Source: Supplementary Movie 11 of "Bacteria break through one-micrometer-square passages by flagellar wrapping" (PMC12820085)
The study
The authors built a microfluidic device (Q-1D) with straight PDMS channels about 1 µm wide and deep, laid on glass, to mimic a narrow passage in the gut of a stinkbug. They film how bacteria with different flagellar arrangements behave inside it.

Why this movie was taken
It looks at the flagellar filaments of Salmonella enterica, a peritrichous species (many flagella distributed over the cell surface), in Q-1D. Cells were labelled with a fluorescent dye, which shows the cell body and the filaments, and suspended in buffer with 0.4% methylcellulose, which makes it viscous. Fluorescence microscopy, one frame every 10 ms; area 33.3 × 8.8 µm. The clock (no unit printed, evidently seconds) starts at 0.00 and the last frame reads 3.77. The movie has two parts: first the fluorescence alone in greyscale, then the same sequence again with a magenta overlay indicating the channel boundaries (fluorescence in green).

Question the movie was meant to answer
How are the flagellar filaments arranged relative to the cell body in the channel, and does this arrangement change as the cell moves?

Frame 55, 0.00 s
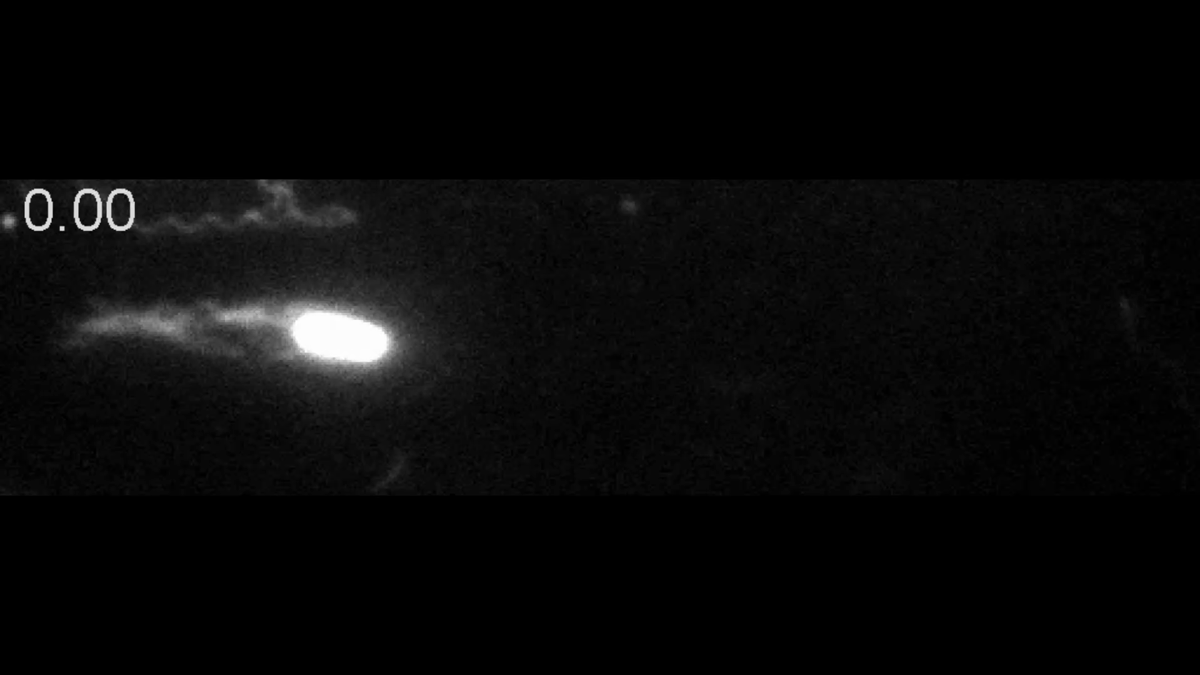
This is a single *Salmonella enterica* cell, a rod driven by several flagella rooted at scattered points on its surface. In each flagellum, a rotary motor powered by proton flow turns a hook, which spins a long helical filament of flagellin. From other work, counterclockwise rotation lets the filaments wrap together into a bundle behind the body and push it forward, while the body counter-rotates. When one or more motors switch to clockwise, their filaments change helical shape and leave the bundle, and the cell tumbles. Methylcellulose raises drag on both body and filaments. The experiment asks whether a channel barely wider than the cell leaves that trailing bundle intact, or makes filaments spread or fold around the body.

At this moment the filaments lie mostly at one pole, streaming about 6 µm from a body nearly 3 µm long, with none resolved beyond the other pole. This fits a rear bundle on a cell heading away from its filaments, though one frame cannot show motion. The bundle looks loose, with at least two strands separating near the body. The body is so bright that its glare would hide any filament lying against it. The wavy thread nearby, with no body attached, is probably a shed filament. The walls are not visible here, so I cannot yet tell whether the cell is inside the channel.

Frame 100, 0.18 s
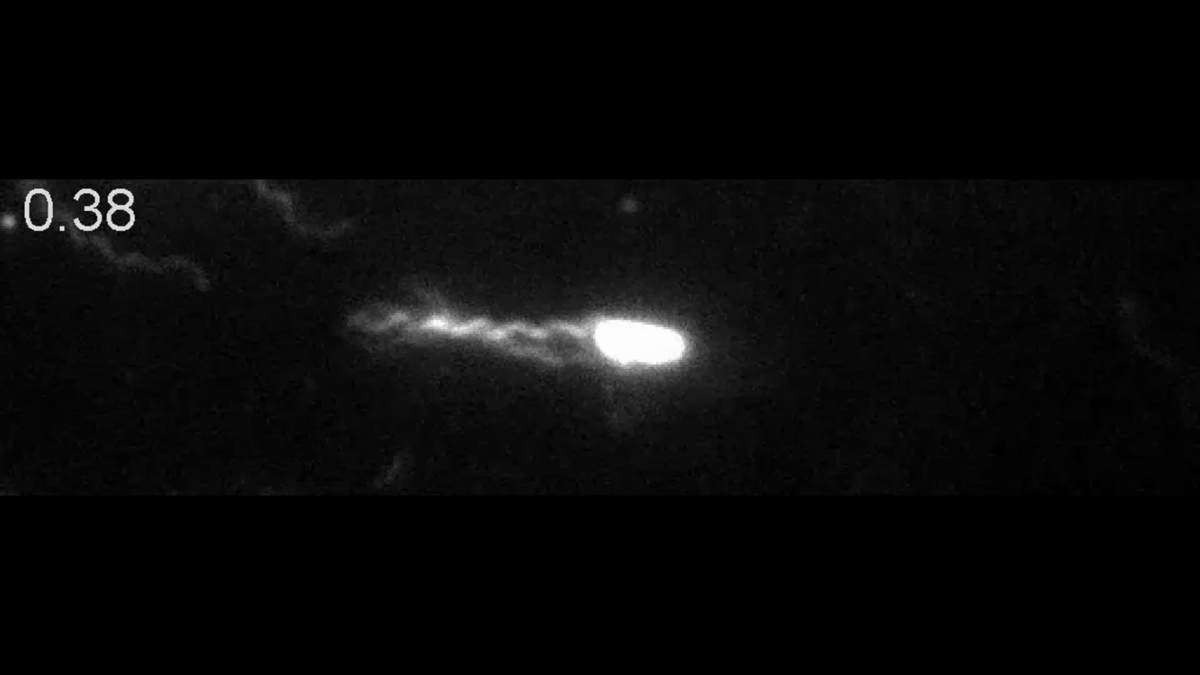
The cell is swimming with its filaments behind it, which confirms the rear-bundle reading. It moved about 8 µm body-first by 0.38 s on the movie's clock, averaging roughly 21 µm/s. The bundle is dynamic: its wavy strands ran close together at 0.07 s, splayed by about 0.18 s with one bowing out in a broad arc, then gathered again into a narrower helical bundle. The cell slowed from about 24 to 15 µm/s while they were spread and sped up as they regrouped, as expected if fewer filaments were then pushing in concert. One motor may have briefly reversed, or the loose bundle may simply have swung around as it turned. The cell kept its heading, so this was not a full tumble.

The body tilts from side to side, probably wobbling against an off-axis bundle. The filaments spread over about 3 µm, wider than a 1 µm channel, so either the cell is not inside one or its filaments can pass beyond the walls, which are not visible here. One bodiless thread drifts away on its own, supporting a shed filament, while a second stays where it is, probably caught or attached to something beyond the view.

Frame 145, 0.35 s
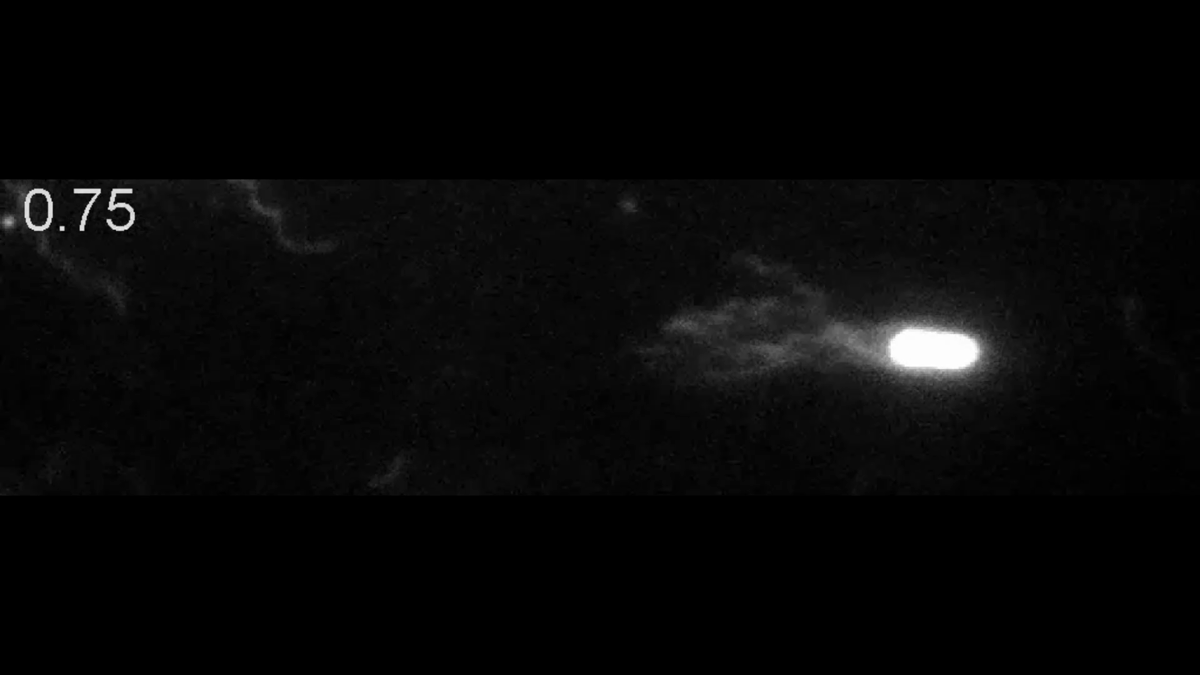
The cell keeps swimming body-first behind a bundle that tightens and then works loose again. It covered another 8 µm by 0.75 s, again averaging about 21 µm/s. At 0.43 s a filament stuck out sideways near the rear of the body. By 0.50 s it was no longer distinct, probably swept back into the bundle, which was then a single tight helix, and around that time the cell moved fastest, at 26 to 30 µm/s. The bundle then loosened, speed fell to about 17 to 20 µm/s, and the body tilted, supporting the link between bundling and thrust.

By 0.68 s the filaments bowed apart just behind the body. At 0.75 s they instead converge into a narrow neck there, while their outer parts still fan over 3 µm and the body lies straight. This is probably a bundle re-forming from its bases outward, with the free ends last to join. Brief motor reversals or a loss of synchrony between filaments could cause the splaying; the cell kept its heading, so neither became a tumble. The walls are not visible here, so how the fan sits relative to a channel cannot be judged.

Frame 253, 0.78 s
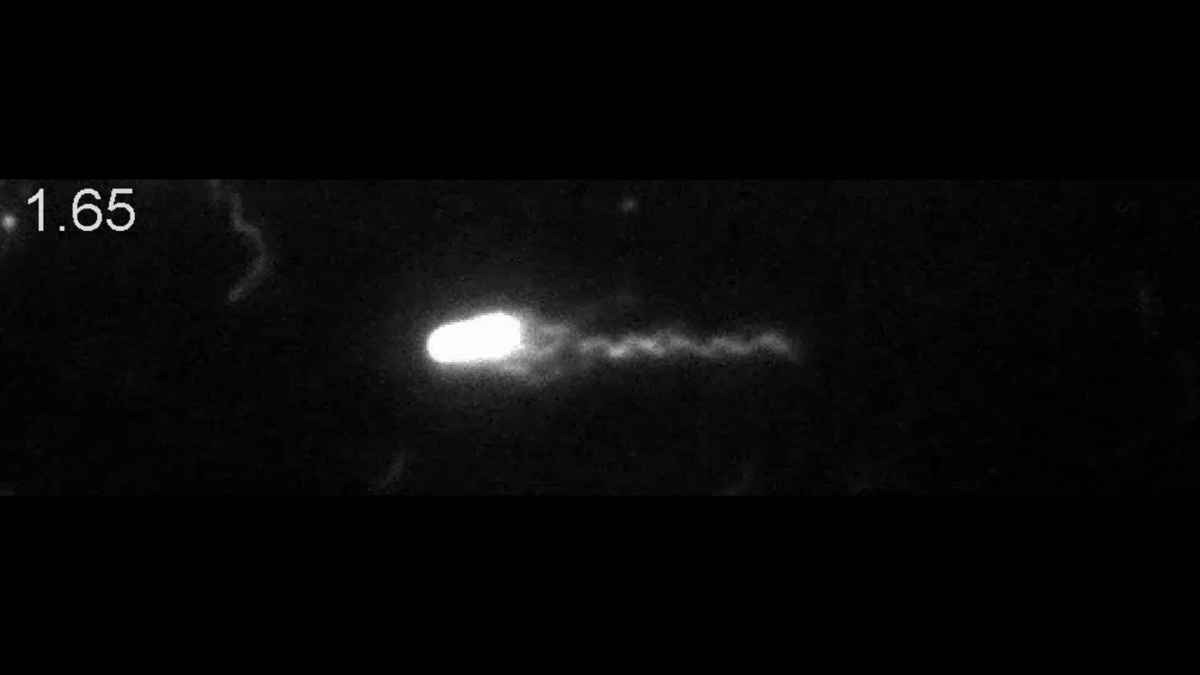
The cell reversed direction by moving its flagellar bundle from one end of the body to the other. It pushed on until about 0.88 s on the movie's clock, when the body tilted by about 30° and strands bowed apart around its rear pole. It stopped at about 0.93 s, as strands arched along both flanks and past the leading pole until they briefly caged the body. By 1.05 s most filaments lay looped and spread off the former front, and by 1.20 s they had gathered there as a new trailing bundle. The body held its tilt through the turning point and then levelled gradually, so it did not turn end over end; the flagella changed ends. Flagella are rooted all over the body, so they can bundle at either pole. Several motors probably switched and switched back, though rotation itself is not resolved.

The cell then ran back at about 20 to 26 µm/s behind a tight helix some 7 µm long, its bases still flaring around the rear pole. The helix repeats about every 1.1 µm, closer to the curly filament form of *E. coli* (1.3 µm) than to the normal form (2.5 to 3 µm) [PMC7522084], so which rotation sense drives this run cannot be assumed.

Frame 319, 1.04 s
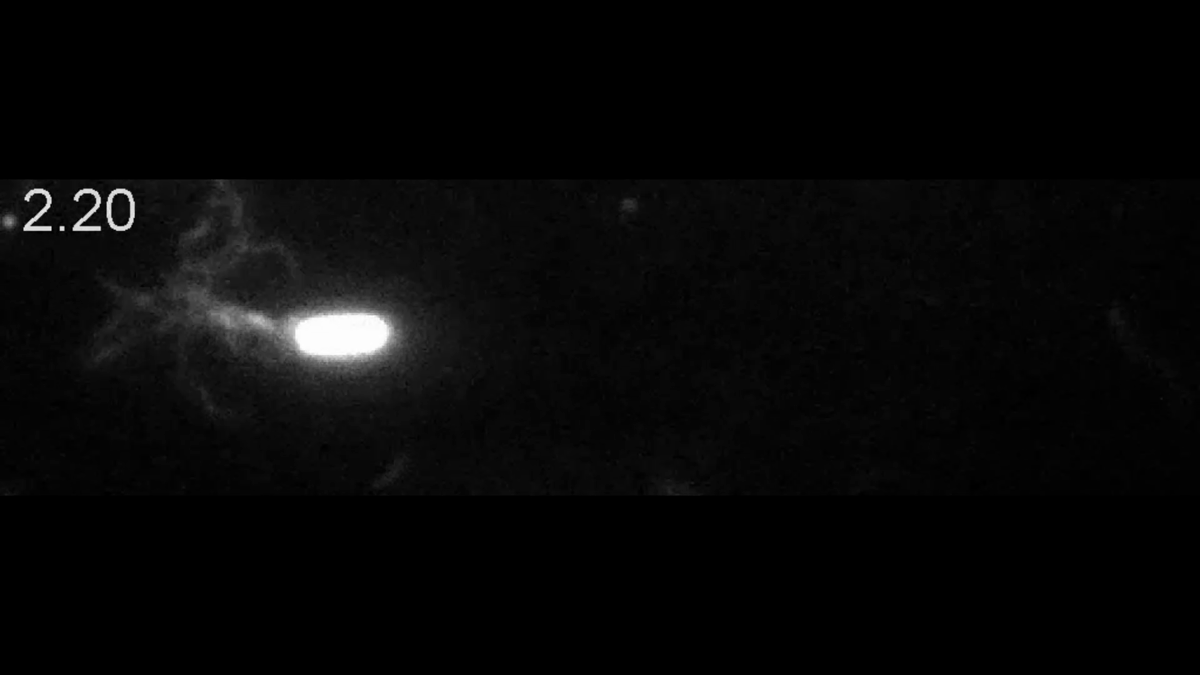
The cell reversed again, and this time the handover of flagella from one pole to the other is seen filament by filament. It ran at about 24 µm/s behind its tight helix, then slowed to about 16 as strands peeled away from the bundle, and stopped at about 1.98 s on the clock. At 1.92 s one filament stood out from the flank near the leading pole, meeting the stray thread there, while others still trailed; by 2.02 s filaments looped past the body on both sides and reached toward both ends. They then swept past the body and gathered behind the new rear pole, and the cell was moving back at about 19 µm/s by 2.20 s.

The staggered departures suggest that motors switched at slightly different times. The trailing strands kept waves of about 1.1 µm as they came apart, so no change of helical form is visible, and the sense of rotation is not resolved. The body rocked by about 30° without turning end over end, as in the first reversal. The new bundle is converged at its base but still frayed outward over at least 4 µm, with the stray thread mixed in.

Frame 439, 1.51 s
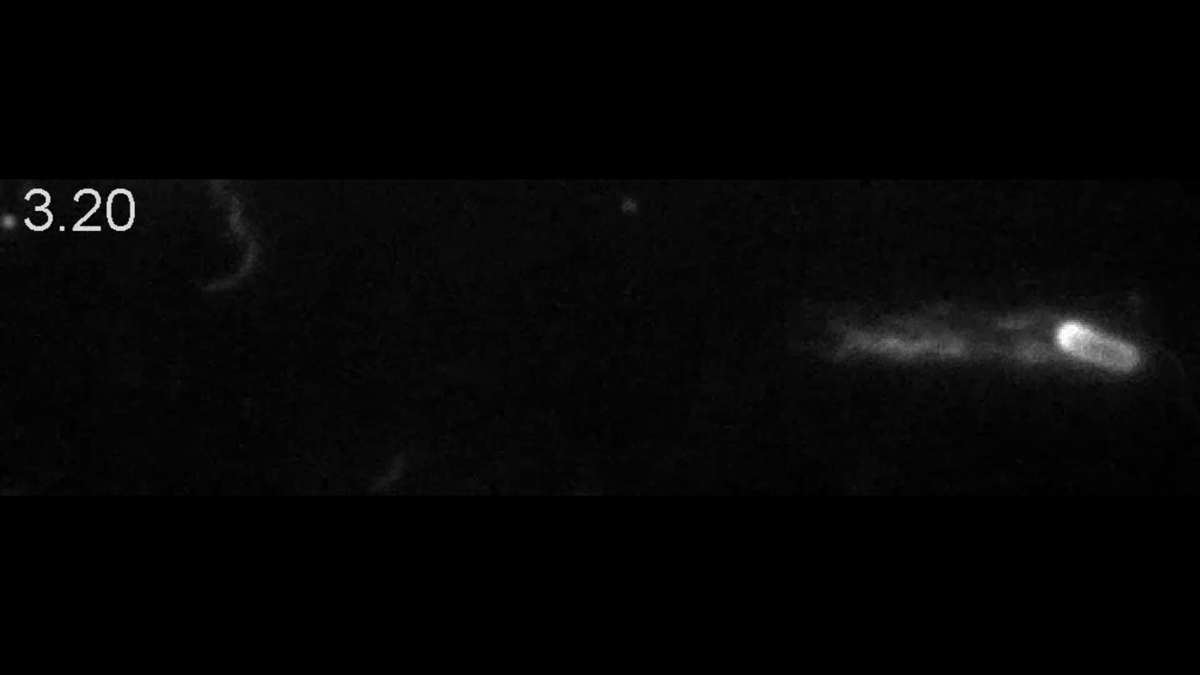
The cell made one sustained run of about 20 µm in a second, with its flagella staying behind the same pole, so the handover produced a working rear bundle. By about 2.40 s on the clock the filaments had wound into a tight helix about 6 µm long. From about 2.60 s strands bowed apart behind the body, and by 2.70 s the bundle had split into at least two wavy strands about 2 µm apart, which then drew loosely together again. Speed dipped from about 22 to 15 µm/s as the strands first bowed out but recovered to about 23 while they were still frayed, so tight bundling is not essential for fast swimming. A brief motor reversal or loss of synchrony could cause such a split; neither became a tumble.

The body still rocks by 10 to 20°. The curved thread left behind shows that part of the earlier 4 µm fraying was shed filament. Another filament flickers at the lower margin between about 2.6 and 3.0 s, probably from a cell just outside the view. The body now looks dimmer and rim-bright, consistent with surface dye, probably as it moves out of the brightest illumination.

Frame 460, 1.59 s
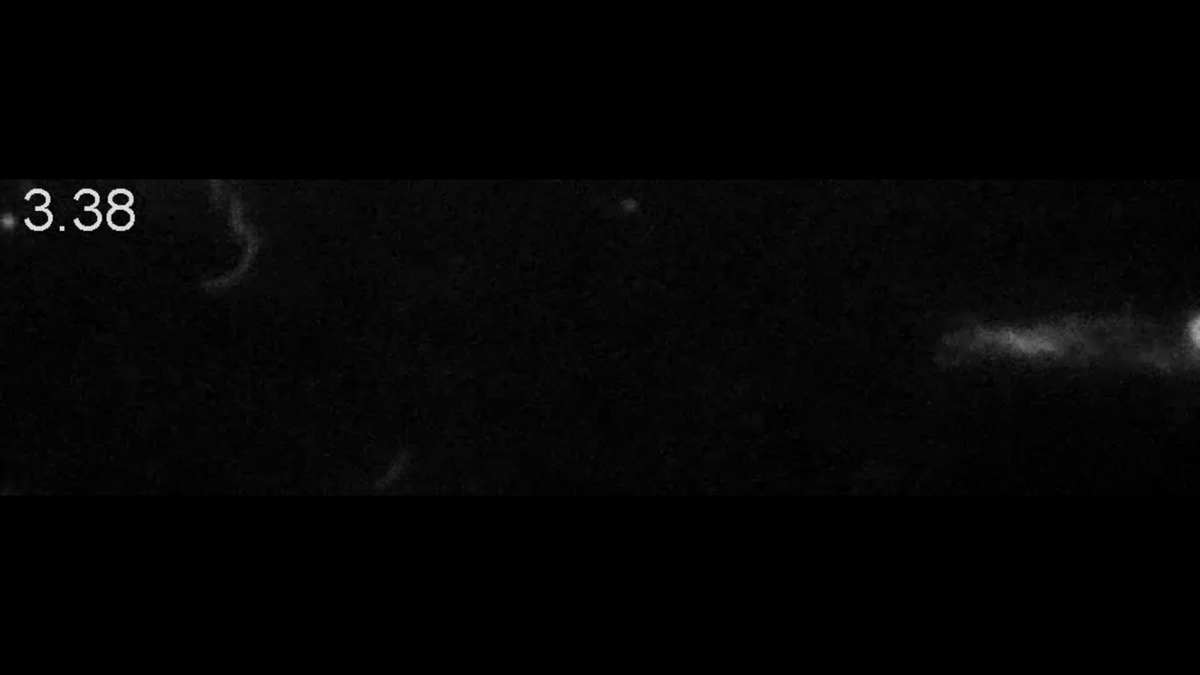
The cell keeps running at about 20 µm/s with its flagella behind it and swims out of view, so this interval brings no reversal or handover of filaments. The body still rocks: its rear pole sits high at 3.20 s on the clock, low by about 3.28 s and partway up again by 3.37 s. Over the preceding second its swings came roughly 0.2 to 0.3 s apart and varied in size, so the wobble runs at about 4 Hz and is not strictly regular. This is probably the body precessing as it counter-rotates against an off-axis bundle.

The filaments remain a loose bundle 6 to 7 µm long. Just behind the body they are faint and spread over nearly 2 µm, then converge into a brighter core farther back, as expected if flagella rooted around the sides meet only behind the rear pole. A faint thread beside the body stays put as the cell passes, so it is probably another shed filament rather than one of the cell's own.

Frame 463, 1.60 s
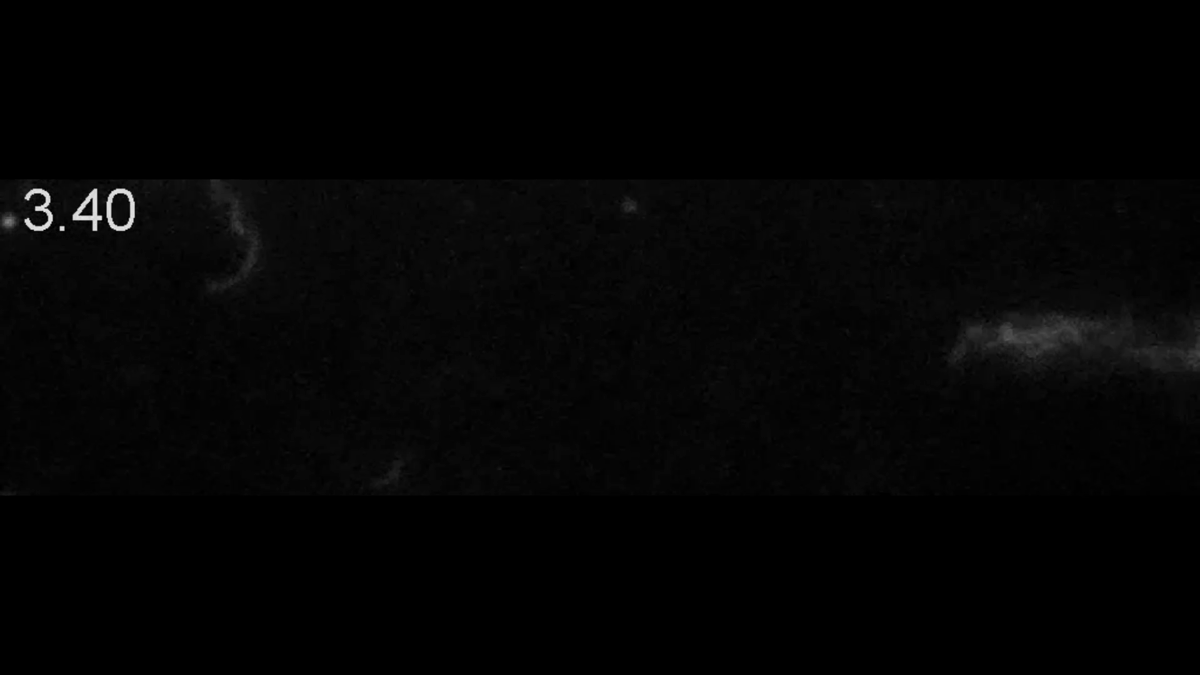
The cell is still running in the same direction with its flagella trailing, and its body has now left the view. The rear tip of the bundle advanced roughly 0.4 µm in 0.02 s on the movie's clock, in line with the earlier 20 µm/s, though a faint tip makes this a crude check. About 7 µm of filament is still visible.

The bundle changed its outline within this one step. Its diffuse core became a wavier band with a hooked free end, and the part nearer the body lies about 0.7 µm to one side of the rear part. This is probably the helical filaments caught at another rotation phase. In other work *Salmonella* motors turn at around 100 Hz or more in dilute fluid, so neighbouring frames need not show successive positions of one turn. Slightly separated strands could look similar; nothing here indicates a motor reversal. The curved thread left behind keeps its shape and place, as expected for a shed filament with no motor.

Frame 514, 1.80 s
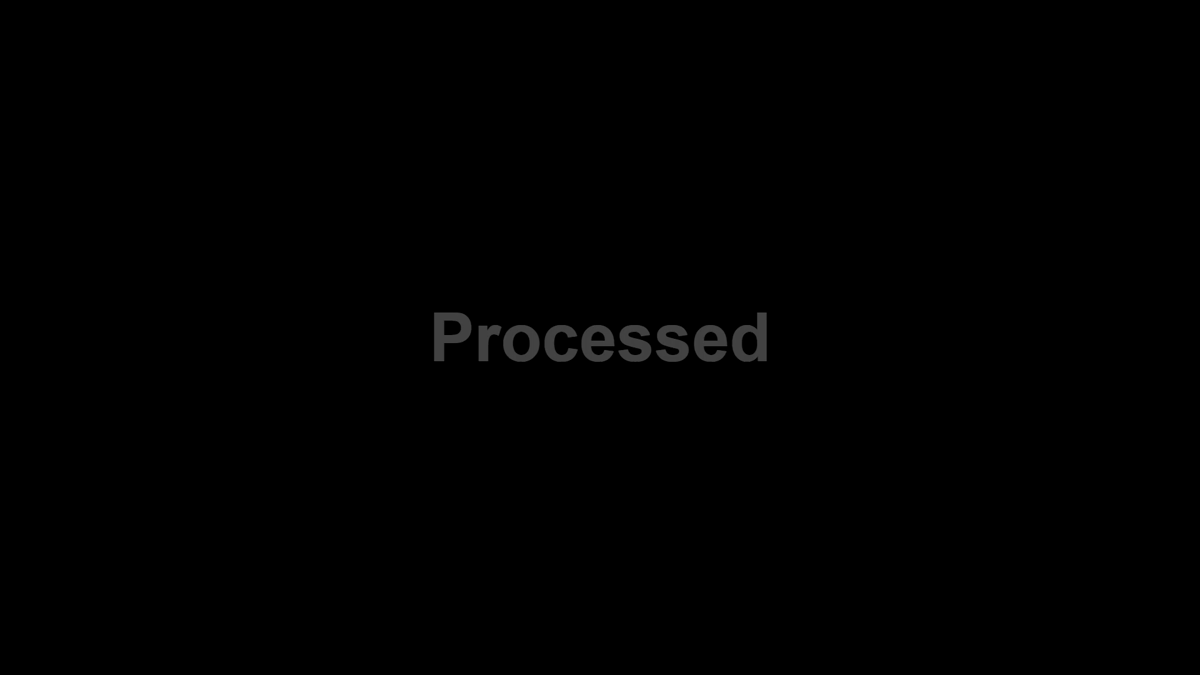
The cell finishes its run with its flagella still trailing and leaves the view, so this sequence ends with no further reversal. The bundle's rear tip kept advancing at about 21 µm/s between 3.40 and 3.57 s on the clock, and only a faint trace remained by 3.68 s. Meanwhile the tip swung sideways by roughly 1 µm and the visible part changed its slant, as expected for a loose helix rotating and wobbling behind a counter-rotating body.

Another filament arched into view at the lower margin by 3.55 s, changed shape by 3.68 s and had largely withdrawn by 3.75 s. Micrometre-scale sweeps this fast suggest a motor-driven flagellum, probably on a cell just outside the view, especially as filaments flickered along this margin several times earlier; a loose filament carried by flow is possible. The shed thread and the nearby short fragment barely move, which argues against strong general flow.

The processed version comes next; its channel outline can show where the body and the splayed filaments lay relative to the walls.

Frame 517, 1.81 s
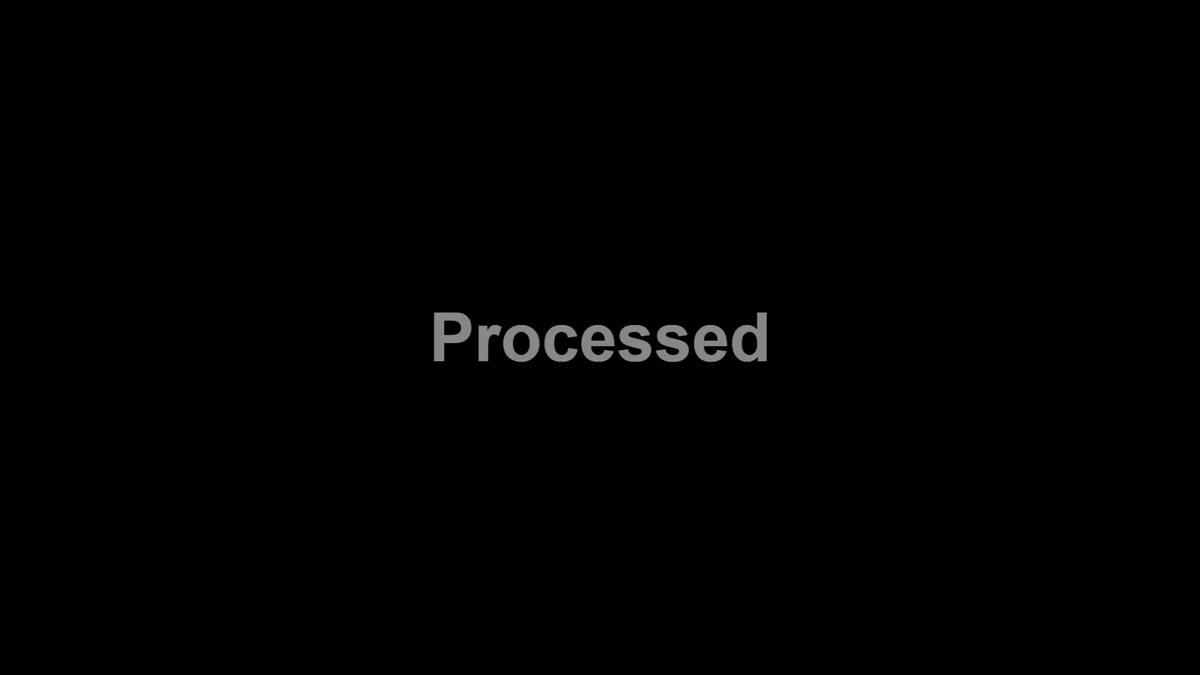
The cell and its flagella are out of sight here, because only the title card for the processed version is showing, so this interval says nothing new about motors, bundle or swimming. My account is unchanged: the cell ran with a rear bundle and twice reversed by gathering its filaments behind the opposite pole.

The next part replays the same cell, so a repeated reversal will not be independent evidence. What it adds is the position of the walls. If the outline shows the cell in open fluid, the wide splaying and steep body tilts are ordinary free swimming. If it places the body inside a channel about 1 µm wide, the filaments must appear to spread beyond the walls, and that will need explaining.

